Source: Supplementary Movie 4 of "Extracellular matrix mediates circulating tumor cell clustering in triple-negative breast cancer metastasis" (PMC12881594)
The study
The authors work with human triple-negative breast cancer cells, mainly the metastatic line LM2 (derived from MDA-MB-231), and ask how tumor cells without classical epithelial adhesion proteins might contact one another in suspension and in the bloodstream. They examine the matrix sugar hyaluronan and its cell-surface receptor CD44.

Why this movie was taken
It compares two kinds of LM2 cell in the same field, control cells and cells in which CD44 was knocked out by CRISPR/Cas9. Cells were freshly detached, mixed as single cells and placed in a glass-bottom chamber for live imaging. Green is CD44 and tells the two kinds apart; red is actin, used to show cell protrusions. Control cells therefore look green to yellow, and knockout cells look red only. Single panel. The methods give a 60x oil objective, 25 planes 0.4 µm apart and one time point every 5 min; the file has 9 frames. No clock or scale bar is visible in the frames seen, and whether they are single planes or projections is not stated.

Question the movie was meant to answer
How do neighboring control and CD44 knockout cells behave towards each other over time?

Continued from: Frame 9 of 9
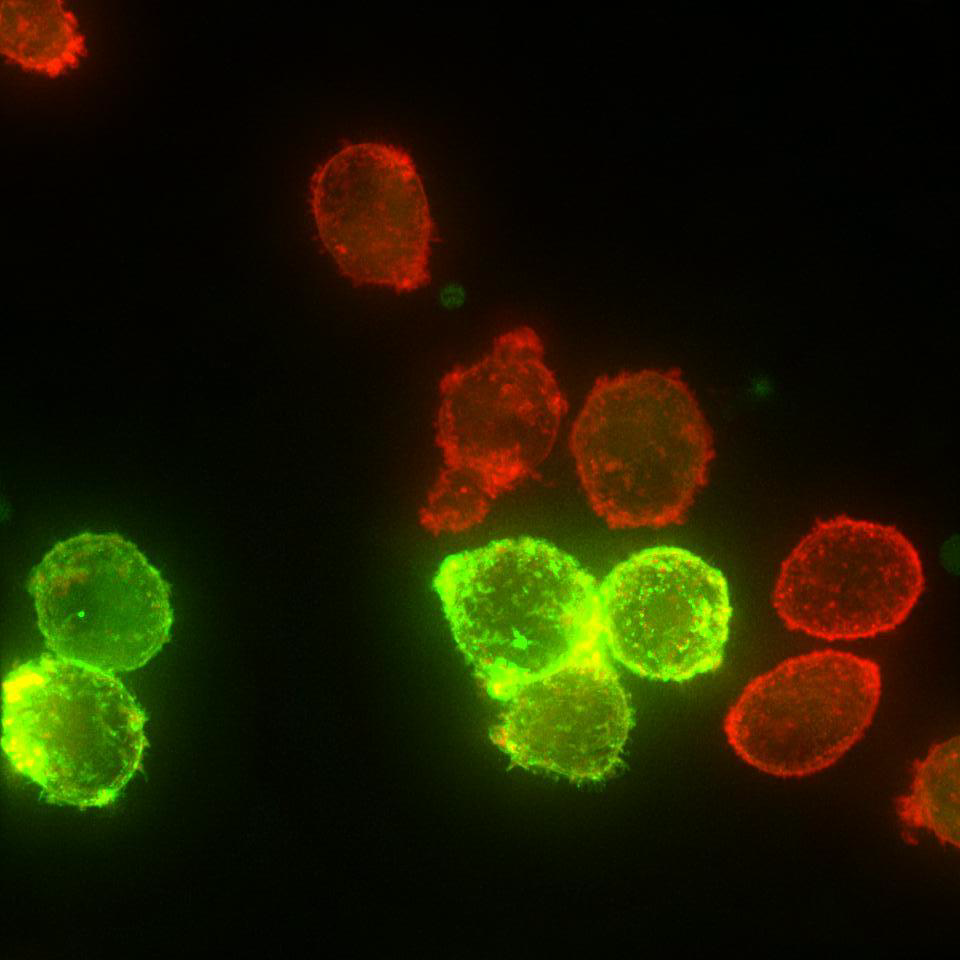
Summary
CD44 holds hyaluronan at the cell surface and, in other cells, links to cortical actin through ERM proteins. Two CD44-bearing cells could therefore be bridged by a shared sugar coat, probably starting at their microvilli. At 0 min a central control pair already shares a broad interface rich in CD44 and actin, while a second control pair lies about a tenth of a cell diameter apart with only fringe between. By about 10 min both kinds of new control contact form: a lone control cell, probably carried by drift, meets the central pair, and the second pair closes its gap. Both contacts then broaden. The lone cell seats more closely by about 25–30 min and stays attached at 40 min, still round and without clear receptor recruitment. In the second pair the upper cell spins on its partner, fastest at 15–20 min, then stops as the interface approaches the width of the central one. Knockout cells keep actin protrusions and come close to each other and to control cells by 5–10 min. They then slide, separate or hover without visible junctions. The cluster at 40 min fits passive encounter followed by selective retention. Times assume 5 min per frame.

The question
Control cells stay with control neighbours, whereas knockout cells come near both kinds without visibly joining. Frames 1–3 show the lone control cell arriving and the second pair closing; frames 3–9 show both contacts held and widened. Frames 2–9 show two knockout cells side by side with a gap of roughly an eighth of a diameter that never closes, and frames 2–3 and 6–7 show near-contacts between knockout and control cells opening again. This suggests that adhesion needs CD44 on both partners. The answer is partial: only two new control contacts form, firm mixed contact was never clearly tested, and drift contributes. Hyaluronan was not manipulated, and direct CD44–CD44 binding, proposed in earlier breast cancer work (PMC10692920), would give the same picture.

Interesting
First, the second pair's upper cell turns by about 55° in 5 min, then about 15°, 8° and nearly nothing, while its contact persists and broadens. Links may begin as a swivel and lock as they multiply, or fluid movement may simply die down. I am confident of the rotation, unsure of its cause; tracking spin under gentle controlled flow, with and without hyaluronidase, would tell.

Second, the lower cell of that pair keeps a large CD44- and actin-rich patch on its flank, about a quarter turn from its partner, before and after contact. It may be a uropod-like cap left from detachment, so polarization need not be driven by contact. I am confident of the patch, unsure of its origin; ERM staining and ERM inhibition would test it.

Third, several knockout cells are elongated or lobed, while most controls stay round. One knockout with a lumpy process and another elongated one both shorten by about an eighth over 40 min, and a pointed CD44-rich corner on a central control cell blunts too. These shapes may be relaxing after detachment, or CD44 loss may alter membrane–cortex attachment, or the clones may differ. Confidence is low to moderate; shape scoring across several clones with CD44 re-expression would test it.

